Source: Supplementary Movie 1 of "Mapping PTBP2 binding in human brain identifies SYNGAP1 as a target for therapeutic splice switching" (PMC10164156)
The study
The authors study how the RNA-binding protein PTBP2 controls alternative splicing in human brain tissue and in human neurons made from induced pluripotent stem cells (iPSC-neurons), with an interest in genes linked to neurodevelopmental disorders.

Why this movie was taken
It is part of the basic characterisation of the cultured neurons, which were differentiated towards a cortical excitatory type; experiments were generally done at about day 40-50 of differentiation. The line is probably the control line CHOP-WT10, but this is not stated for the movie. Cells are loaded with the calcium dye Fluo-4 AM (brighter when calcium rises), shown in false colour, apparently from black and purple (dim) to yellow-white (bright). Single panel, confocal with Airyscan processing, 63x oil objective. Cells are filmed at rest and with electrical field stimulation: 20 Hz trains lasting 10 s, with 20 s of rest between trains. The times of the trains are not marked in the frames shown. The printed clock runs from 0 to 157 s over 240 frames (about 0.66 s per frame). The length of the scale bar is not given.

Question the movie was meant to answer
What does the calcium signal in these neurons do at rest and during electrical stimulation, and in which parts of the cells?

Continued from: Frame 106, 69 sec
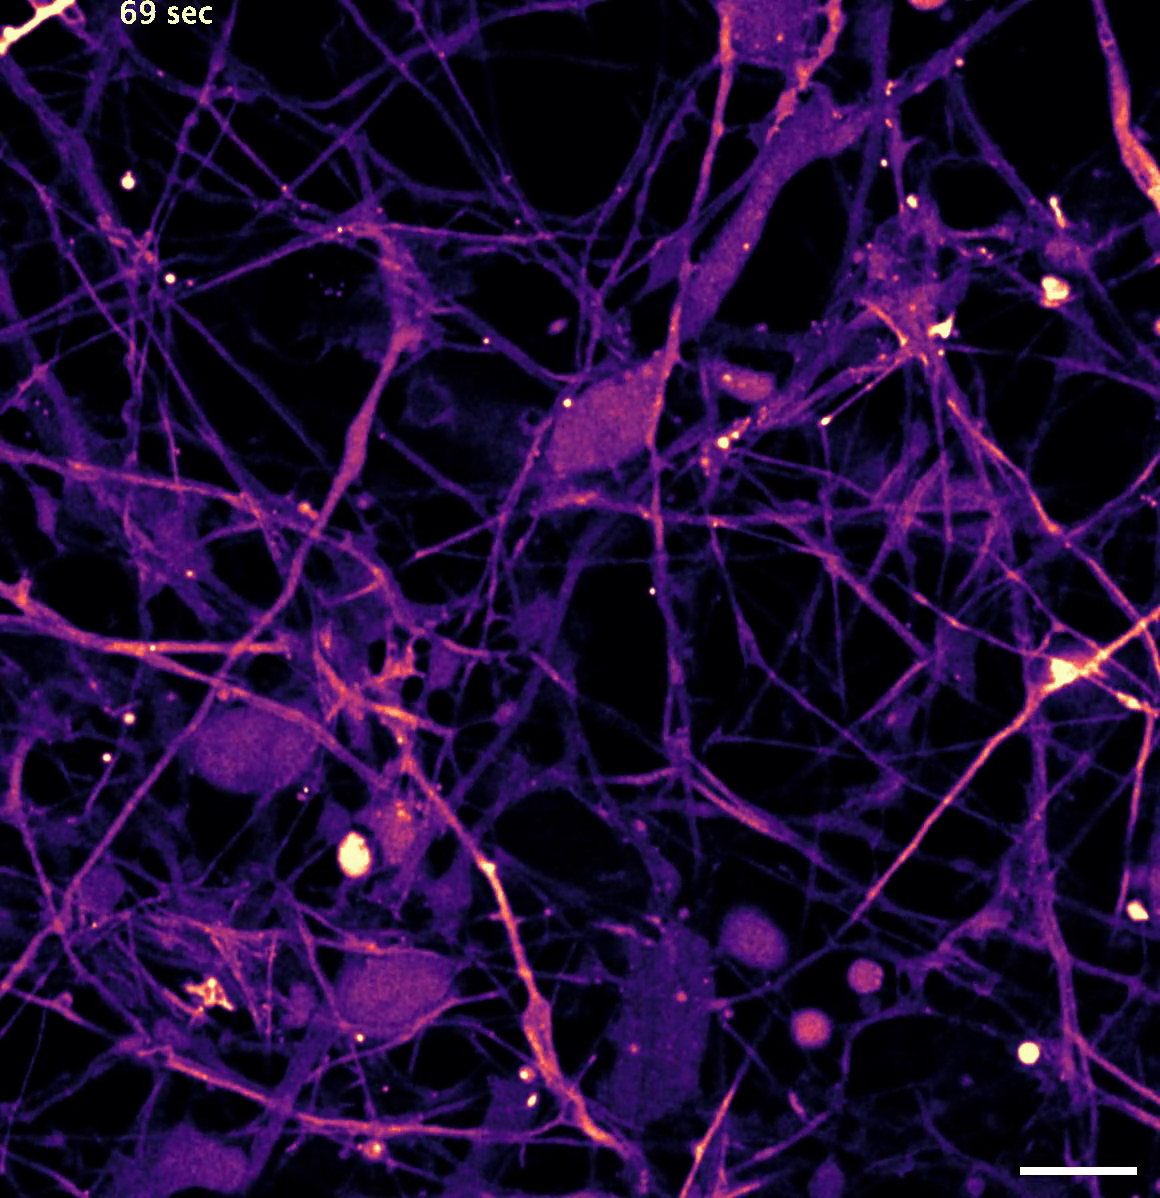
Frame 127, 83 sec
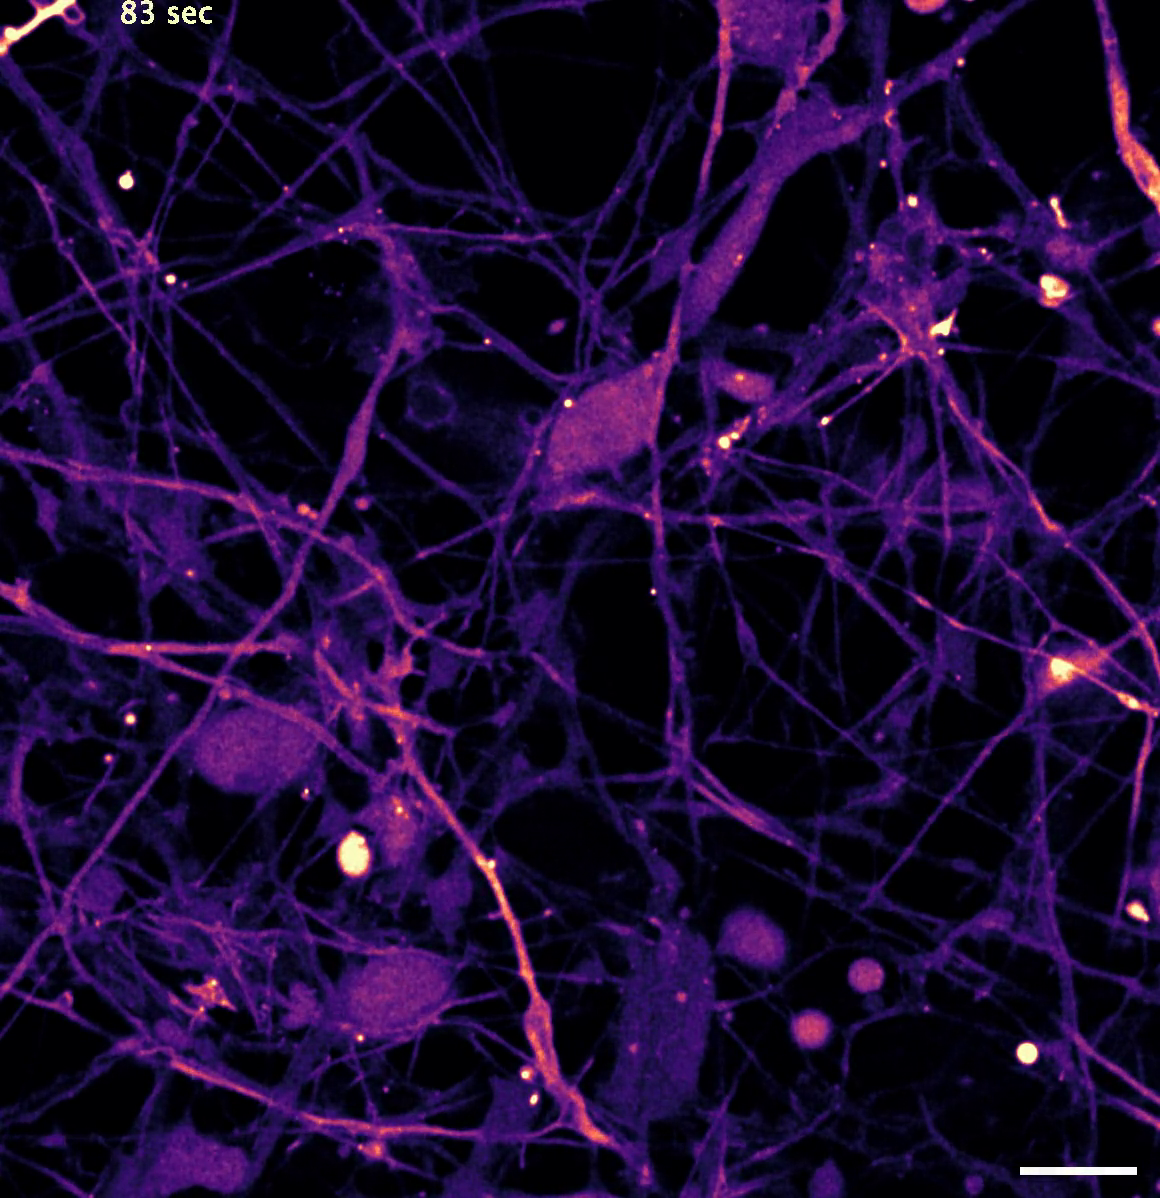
The responding neurites stop gaining calcium at about 73 s and then slowly clear it. Fluo-4 in the thick lower neurite and the branched cluster climbs a little further, crests at 71-75 s and then falls without a step. That matches the predicted end near 73 s and strengthens the case for a 10 s train: once spiking stops, channels close and removal outpaces entry.

Clearance is uneven. The long process of the bright small cell loses half its rise within about 7 s and is faint by 83 s, whereas the thick neurite and its swelling still hold most of theirs. Thin processes have more membrane pumps and exchangers per volume, and a thicker one probably also holds more calcium to remove, perhaps including some released by mitochondria. The small cell also looks softer, so focus drift may exaggerate its fade.

The large somata stay nearly flat throughout rise and fall, so dilution-delayed calcium entry now looks unlikely. The stated 30 s cycle would bring another train near 93 s; the 24 s spacing of the two onsets so far would bring it near 87 s.

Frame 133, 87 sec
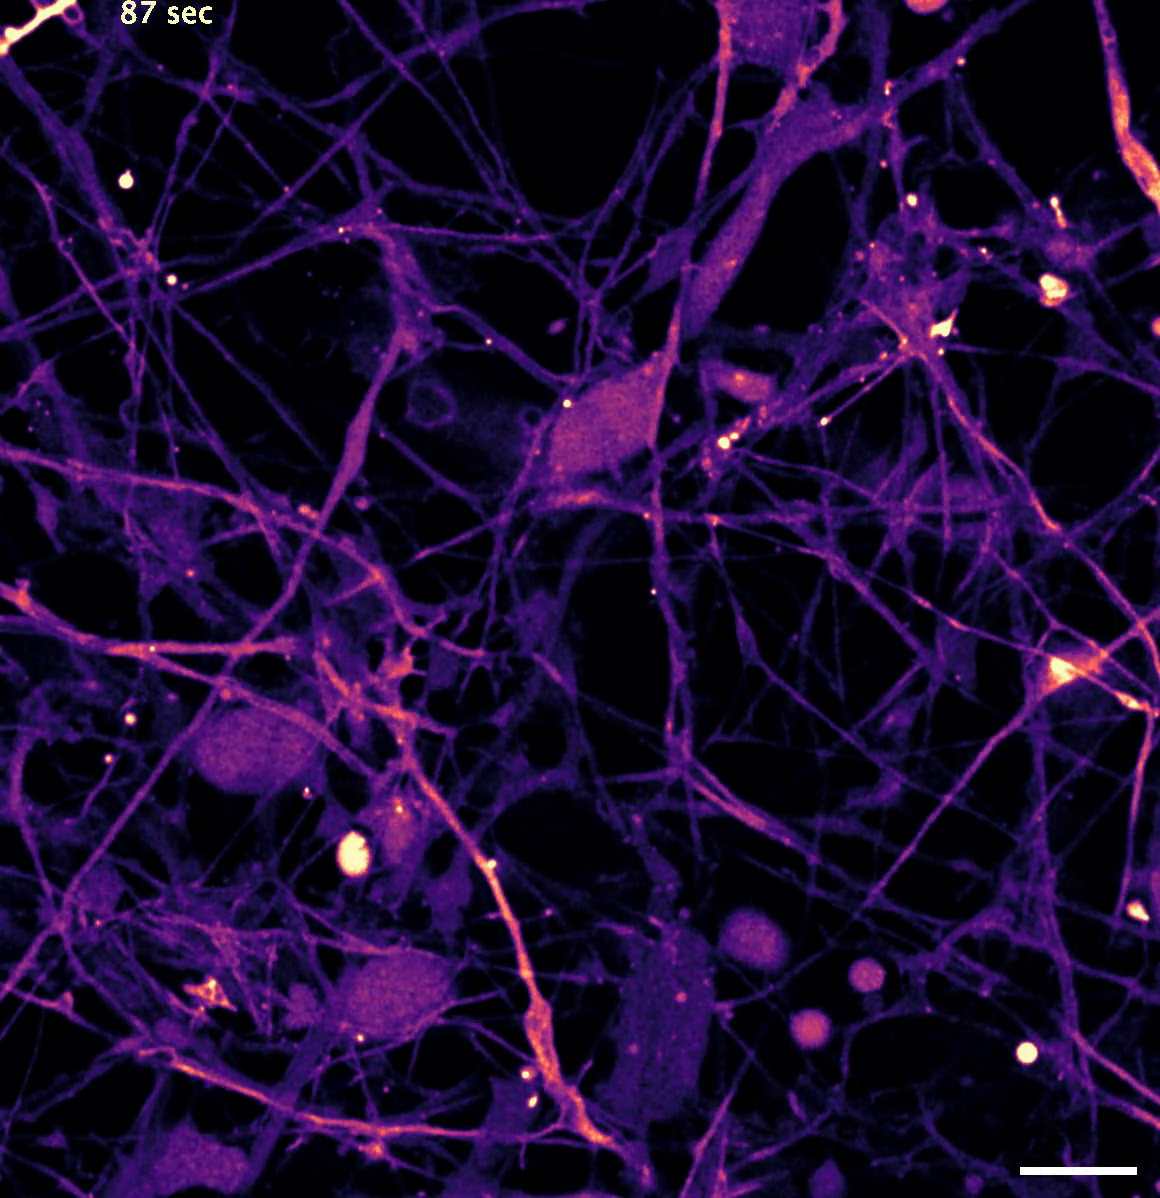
The neurites go from clearing calcium to admitting it again. Until about 85.5 s Fluo-4 keeps falling in the thick lower neurite, its branches and most of the responding mesh, so removal has slowed but not stalled. From about 86 s the fall reverses in many places within a second: the long process of the bright small cell, a short process at the lower edge and the angular body in the lower-left mesh rise most clearly, and the thick lower neurite and its swelling rise more gently. So many separate processes turning upward together, in the same set that responded before, points to a new train rather than a few spontaneous spikes. Some fine neurites also sharpen, so focus may add a little.

The onset comes about 23 s after the last strong one, close to the earlier 24 s spacing rather than the stated 30 s. The thick neurite starts this response with most of its previous load still on board, so new entry adds to calcium not yet removed.

The large somata hold their low level.

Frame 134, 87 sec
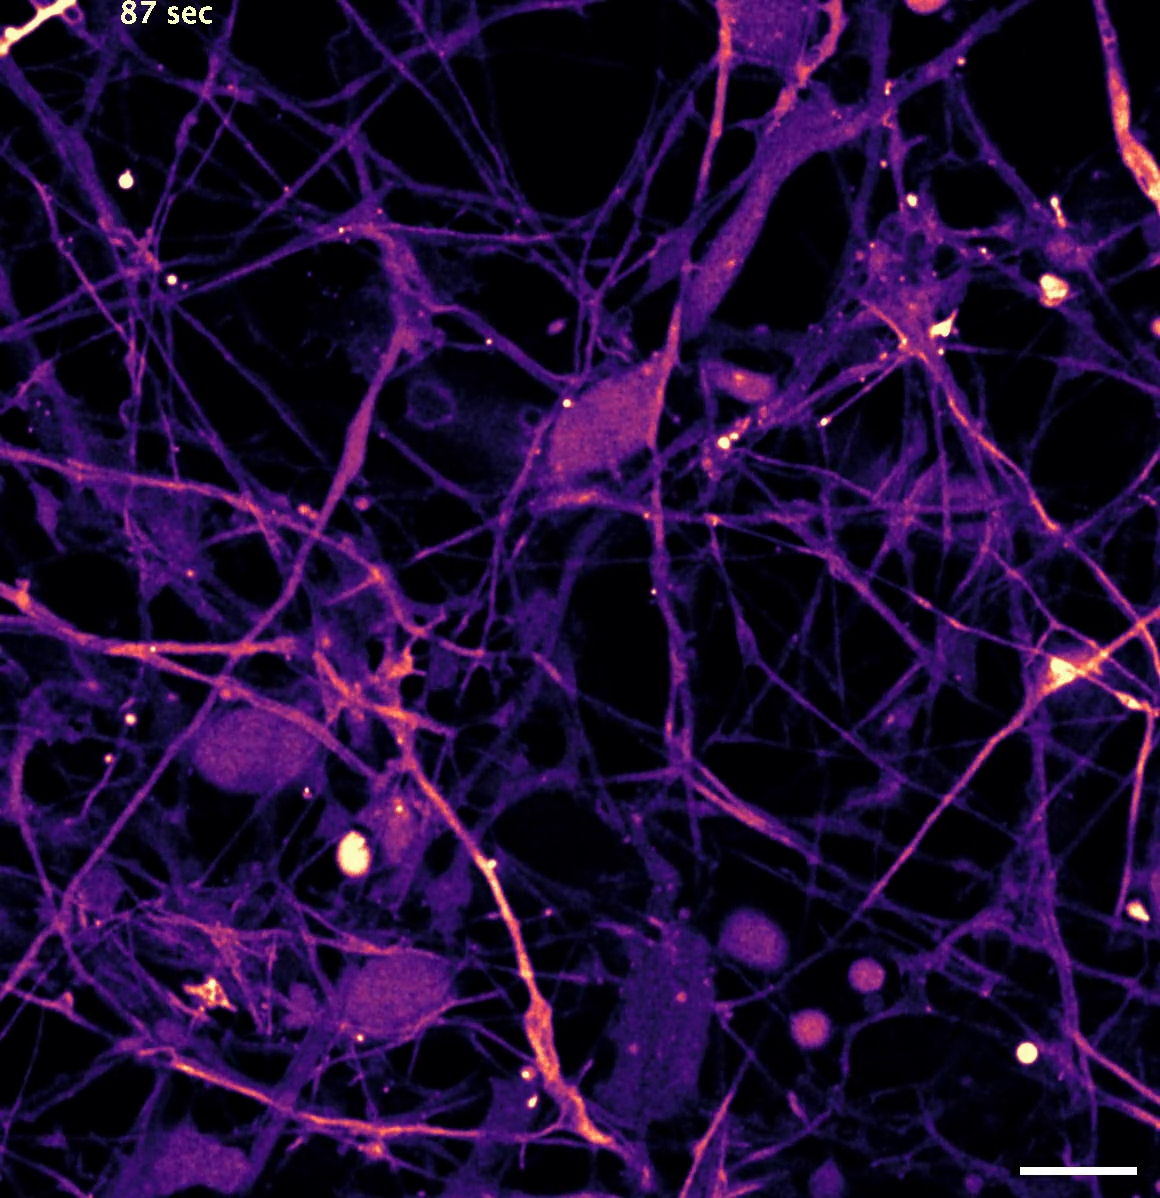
The new shared response is building: within this single step of less than a second, Fluo-4 rises by about 13% on average across the responding neurites. The long process of the bright small cell and the short process at the lower edge gain most, while the thick lower neurite, the angular body and the process descending from the upper-right cluster gain too. About 13 pulses of a 20 Hz train would fall within the step, so the rise is probably the sum of many spikes, each adding calcium before the last dose is cleared.

The large somata show no matching jump. A focus shift could sharpen some processes, but it would be unlikely to raise almost the whole responding set at once, and this is the second such step in a row.

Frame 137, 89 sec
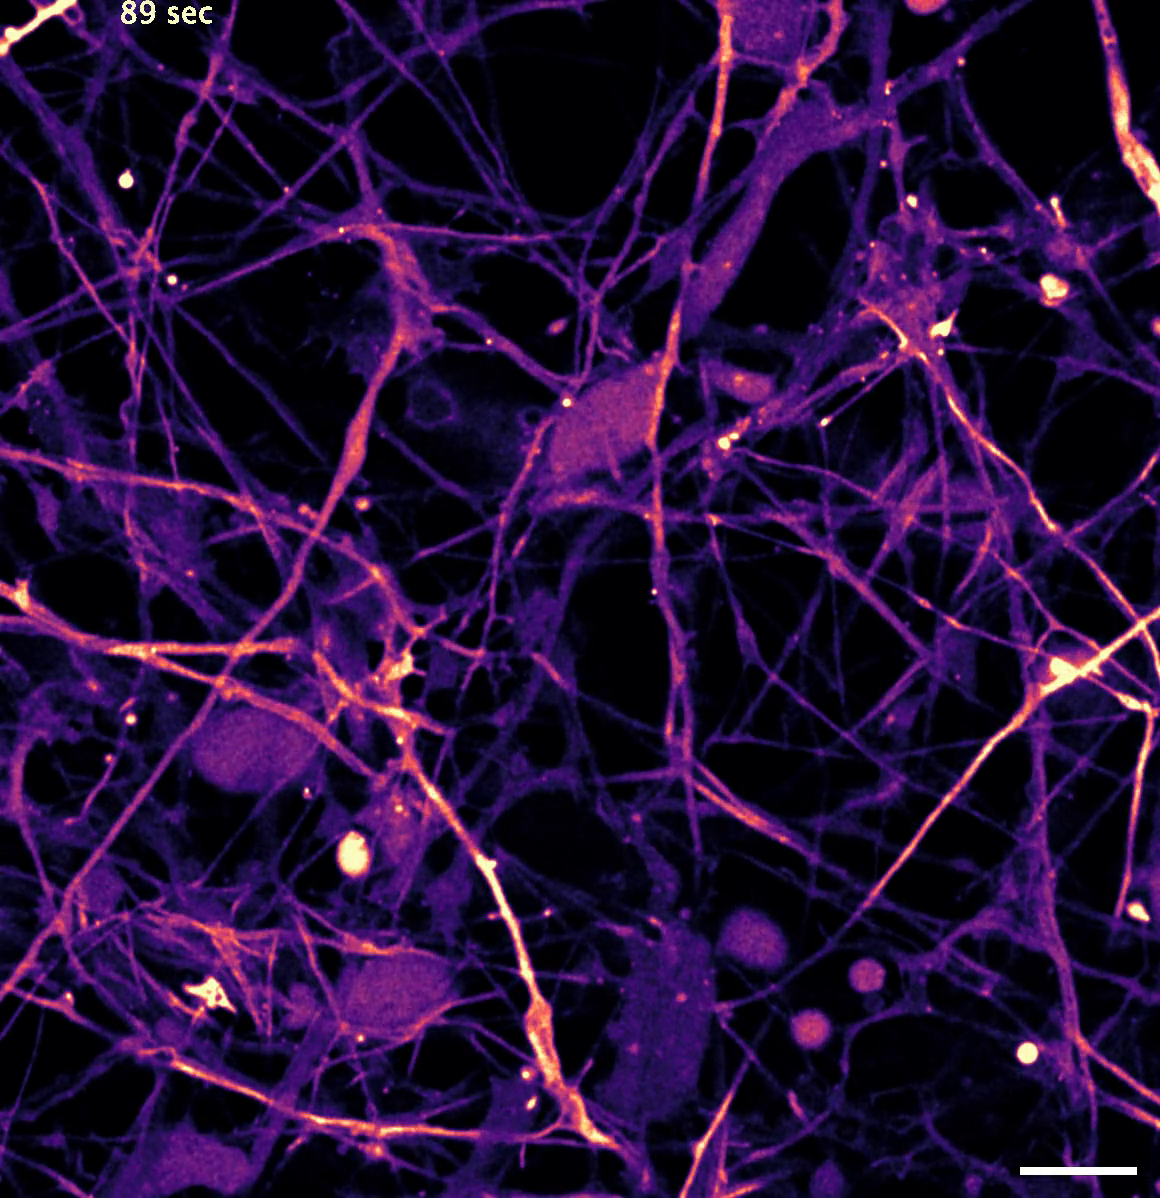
The neurites continue the shared response that began near 86 s, very probably to another train. Over about 2 s Fluo-4 climbs step by step in the thick lower neurite, the long process of the bright small cell, the branched cluster and the process descending from the upper-right cluster. That fits repeated spikes adding calcium faster than it is cleared. The same processes responding again argues that they are reliably excitable, rather than drifting into focus, although some thin neurites also sharpen.

The climb is about one and a half times steeper than at the onset near 63 s. Calcium left from the last train may still occupy part of the cells' buffers, so each spike frees more ions to the dye; in Purkinje dendrites, bursts of identical spikes give growing calcium signals for that reason (PMC2603473). More spikes or more responding axons could do the same.

The rise is also visible in the neurite running along the central soma, the spindle-shaped process to its left and the fine lower-left mesh. The large somata and round bodies stay nearly flat, so calcium entry remains concentrated in processes, perhaps because these somata spike little or buffer calcium strongly.

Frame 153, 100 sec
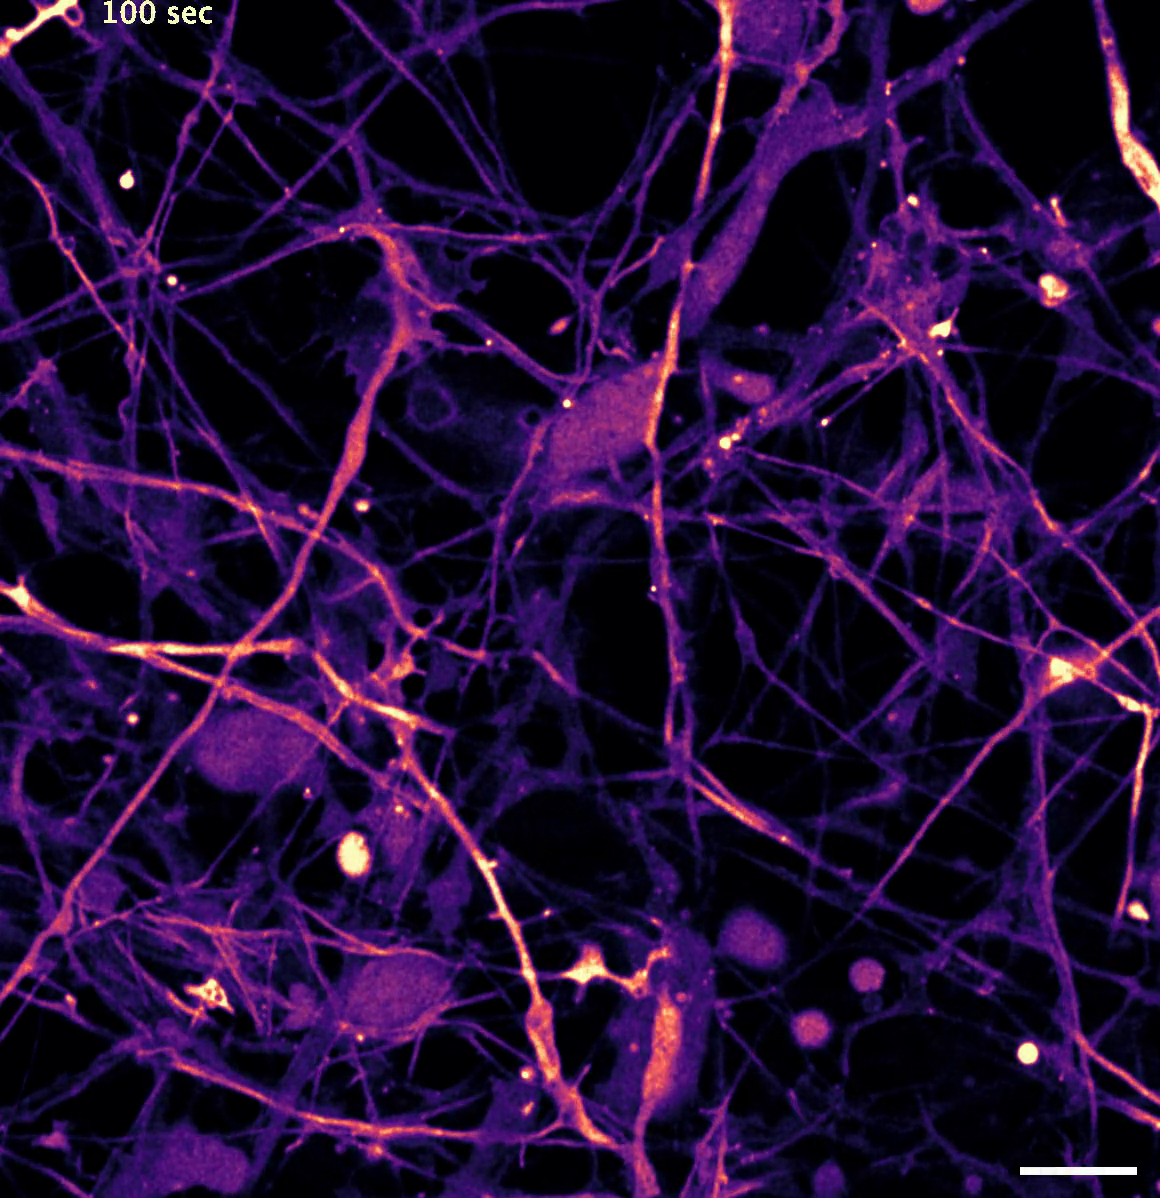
The train that began near 86 s has probably ended, and most stimulated neurites are clearing calcium. Fluo-4 in the thick lower neurite, the long process of the bright small cell and the process descending from the upper-right cluster crests at about 93 s, some 8 s after onset, and falls from about 95 s as removal overtakes entry. The long process falls fastest, as after the last train, so its quick clearance is unlikely to be only optical. The upper branches of the thick neurite hold their level to about 99 s. The large somata stay nearly flat again.

A different calcium event spreads beside the thick neurite. A triangular body, distinct from the one that flared near 50 s, brightens with its curved process from about 91-94 s, steeply by 97 s. An elongated compartment at the dim lower soma follows about 3 s later, then the process leaving it. A spike would cross this distance in milliseconds, so the delay suggests a wave of store release, probably through IP3 receptors, though slower filling of a thicker compartment is possible. It could be a thin neuron or glial cell overlying the dim soma. It starts late in the train, so stimulation may have triggered it, but coincidence is possible.

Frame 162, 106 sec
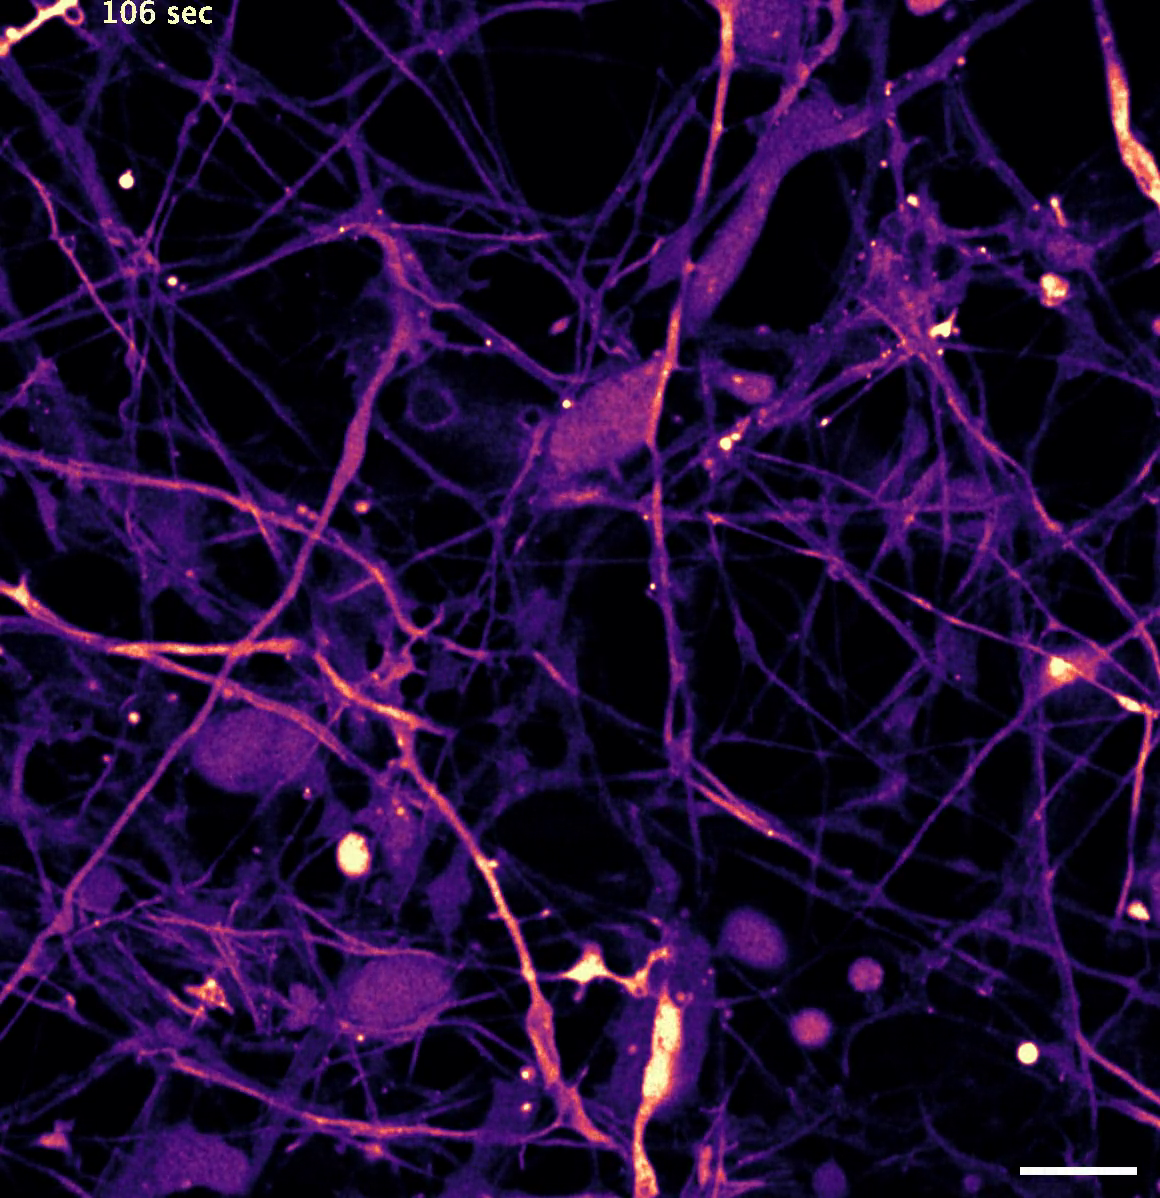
The stimulated neurites and the spreading event now go opposite ways. Calcium removal continues in the thick lower neurite, its upper branches and the long process of the bright small cell, where Fluo-4 declines gradually over these 6 s, as expected once spiking stops. The large somata stay flat.

Meanwhile the elongated compartment climbs steadily until it nears display saturation, and the process leaving it brightens downward. The triangular body stays saturated. A rise continuing about 11 s after the neurites began to fade cannot be the train's direct spike-driven entry. It better fits a self-sustaining source, probably IP3 receptors releasing stored calcium that promotes further release, although prolonged spontaneous firing could also do it. The surrounding dim soma does not brighten, so the compartment probably belongs to a separate overlying cell, possibly glial.

A small body near the lower-left edge also brightens, perhaps another local transient, while the angular body in the mesh dims. These cells evidently do not share one rhythm.

